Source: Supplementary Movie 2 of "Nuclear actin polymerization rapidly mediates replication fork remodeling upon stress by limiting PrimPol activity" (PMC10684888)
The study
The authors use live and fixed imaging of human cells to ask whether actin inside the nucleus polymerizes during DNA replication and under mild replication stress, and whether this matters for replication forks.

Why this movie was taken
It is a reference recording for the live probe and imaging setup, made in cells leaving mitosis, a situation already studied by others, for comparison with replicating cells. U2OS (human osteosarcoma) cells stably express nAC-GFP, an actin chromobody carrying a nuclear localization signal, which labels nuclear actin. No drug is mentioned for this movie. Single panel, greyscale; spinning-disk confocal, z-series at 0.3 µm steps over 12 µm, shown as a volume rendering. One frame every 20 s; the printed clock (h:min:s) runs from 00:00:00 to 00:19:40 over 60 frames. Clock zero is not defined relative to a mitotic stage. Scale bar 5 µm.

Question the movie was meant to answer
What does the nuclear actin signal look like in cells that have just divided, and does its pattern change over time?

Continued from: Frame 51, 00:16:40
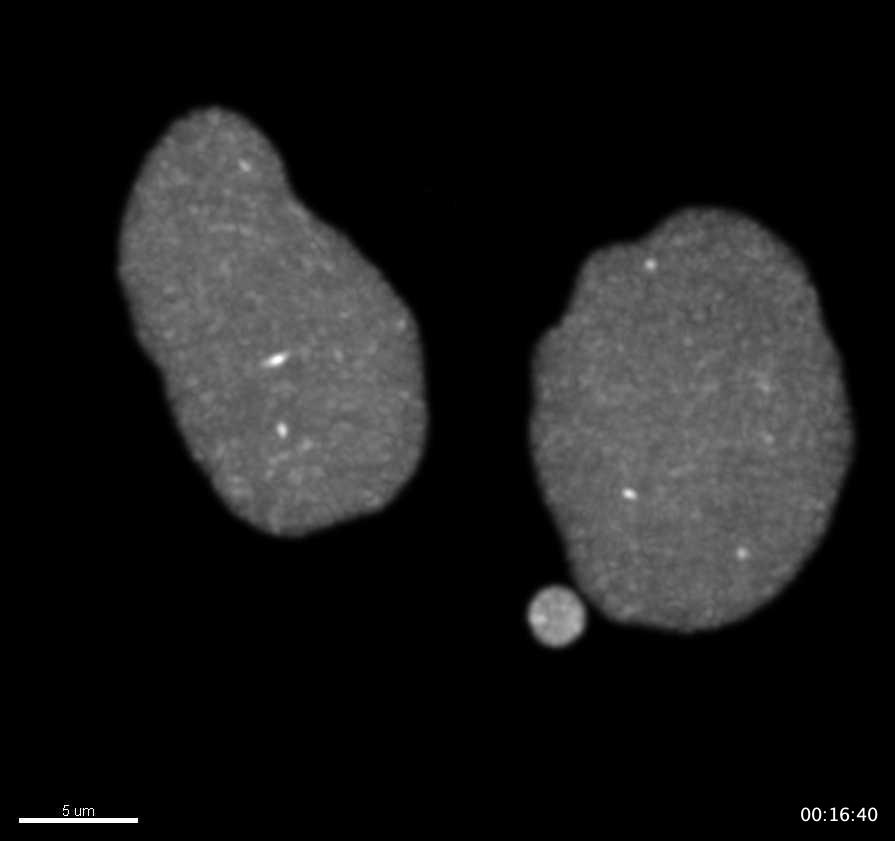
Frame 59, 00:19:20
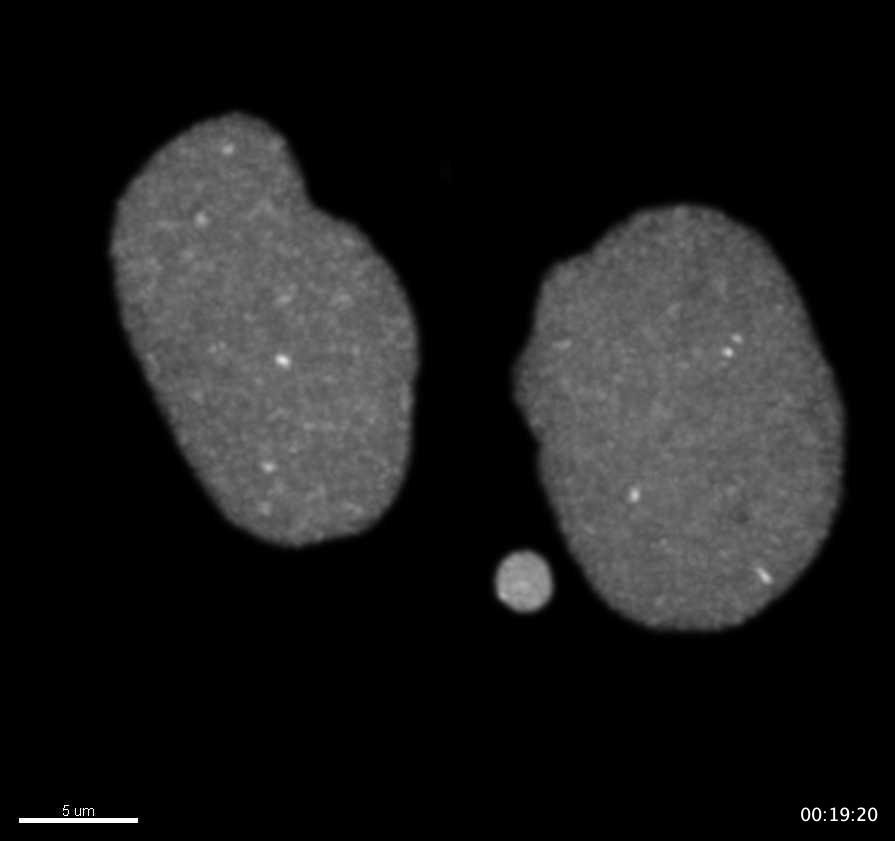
Nuclear actin stays in the sparse state it had settled into: a few durable assemblies over a pool that still changes within tens of seconds. Four survive the whole interval, two per nucleus, which supports stable bundles amid faster turnover. The left nucleus's central bundle swings between tilted rod and compact spot without disappearing. Its partner turns from upright to sideways and dims by 00:17:00, while their separation grows from about 3 to 4.5 µm, so the two are not rigidly linked. The right nucleus's lower outer bundle becomes a rod again and moves from about 2.3 to 1 µm from the nuclear edge, probably carried by local chromatin motion.

Assembly has not stopped: that nucleus loses its upper inner focus, while a pair of spots in its upper outer region is clear at 00:17:20, weak by 00:18:00, and then reappears as a pair or a single spot at nearly the same place. Repeated nucleation there, or filaments tilting in and out of view, could explain this.

The left nucleus widens again, by about 6%, while the right one turns slightly without growing. The probable micronucleus leaves its neighbour again and becomes nearly uniform by 00:19:00, with no renewed mesh.

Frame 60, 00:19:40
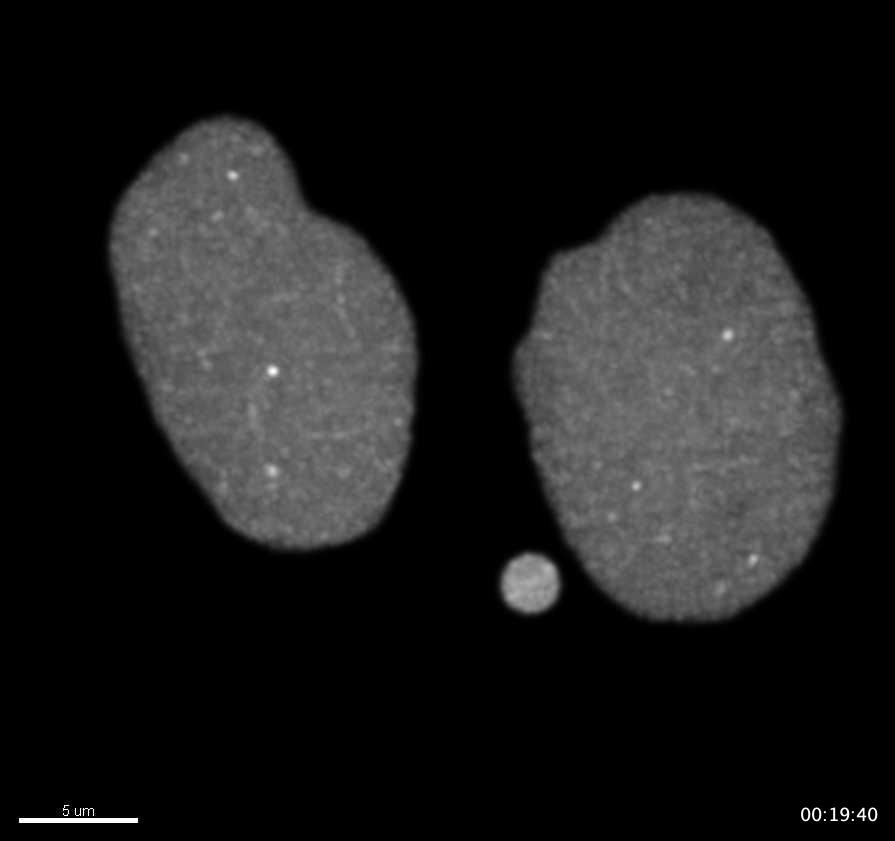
Nuclear actin ends the recording in its sparse state, with the durable bundles retained and the finer pool still changing. All four long-lived assemblies persist for these last 20 s. The left nucleus's central bundle and the right nucleus's lower outer rod both shrink to compact spots, as expected if they tip end-on again, though shortening is possible. The right nucleus and its inner bundle shift together by about 0.4 µm, and the lower outer bundle by about 0.9 µm in broadly the same direction, so the bundles are carried with the nuclear interior yet keep some local freedom.

The right nucleus's upper outer pair becomes one bright spot, by merging, loss of one member or alignment along the view. Faint lines appear in the left nucleus, including a beaded one near its inner edge, so weak assembly probably continues.

Across the movie, numerous rods and brief long filaments give way unevenly to a few bundles while both nuclei enlarge. This fits declining post-mitotic assembly. The haze falls by 10% or less, so bleaching alone is an unlikely cause, but the undefined mitotic stage and the single pair limit the reading.

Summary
These nuclei concentrate nAC-GFP behind import-competent envelopes and hold actin both as a diffuse pool and as polymer. At 00:00:00 short rods and foci are abundant, about twice as many in the right nucleus, and by 00:04:20 that excess has largely gone; the left nucleus's count only declines clearly after about 00:10:00. Fine filaments come and go within tens of seconds, including one of about 4 µm at 00:03:40 and one of about 6 µm at 00:07:20, with a burst around 00:10:00-00:10:40. Formin-driven assembly and cofilin-driven severing could explain this, but neither was tested here. Brighter assemblies, probably bundles, last for minutes, pivoting and drifting with the nuclear interior as the right nucleus turns clockwise before 00:09:40 and back after 00:12:00. From about 00:16:40 each nucleus keeps two prominent ones over a sparse, still-changing background.

Over the movie both nuclear outlines become about 9-13% longer and 27% wider, in uneven steps, and the right nucleus's inner notches become shallower. This fits early-G1 expansion, although flattening and rotation may contribute. The presumed midbody-flanking actin has nearly vanished by 00:14:00. The probable micronucleus shows a mesh and rim from 00:12:00 to 00:13:20. The image stamped 00:12:20 duplicates 00:10:00 and is left out of this account.

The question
Partly answered. The signal is a diffuse haze containing many rods about 1 µm long, compact foci and occasional longer filaments, and its pattern clearly changes. Detected structures fall from about 66 to 8 in the right nucleus and from 29 to 10 in the left, unevenly, with brief bursts between. The haze dims by only 3-10%, so bleaching is unlikely to explain most of the loss. In the paper's recording of a replicating nucleus with the same probe, bright short rods are not evident and nucleoli stand out instead, so abundant rods are not simply what the probe shows in any nucleus.

The movie therefore shows that the probe reports dynamic nuclear assemblies. It does not establish a post-mitotic programme: there is one pair, presumably sisters, with an undefined mitotic stage and no separate bleaching control. It also does not test actin's role in expansion, and 20 s sampling blurs assembly with rotation.

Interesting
First, the presumed sisters start with unequal polymer loads, then converge. They may differ in timing of envelope closure, actin import or nucleator activity. The difference is clear, its cause unknown. Imaging many pairs from anaphase with an import reporter would test this.

Second, a few bundles outlast the filaments around them. The right nucleus's lower outer one can be followed for about 15 minutes. Crosslinking or chromatin tethering could protect them, though the chromobody itself might stabilise them. I am fairly confident they persist, much less so why. FRAP, chromatin co-labelling, cofilin perturbation and phalloidin staining of probe-free cells would help.

Third, the probable micronucleus widens from about 2.1 to 2.5 µm, brightens by about three quarters until it exceeds the main nuclei, and transiently forms a mesh. It may keep importing and assemble actin independently, but actin around its envelope could contribute. Envelope rupture triggers formin-dependent nuclear actin in confined migrating cells (PMC12583611); here the body keeps its probe, so only a brief, small breach would fit. I am moderately confident in the growth and brightening, less in internal assembly. DNA, lamin and import markers, plus nuclear-targeted nonpolymerizable actin, would test it.

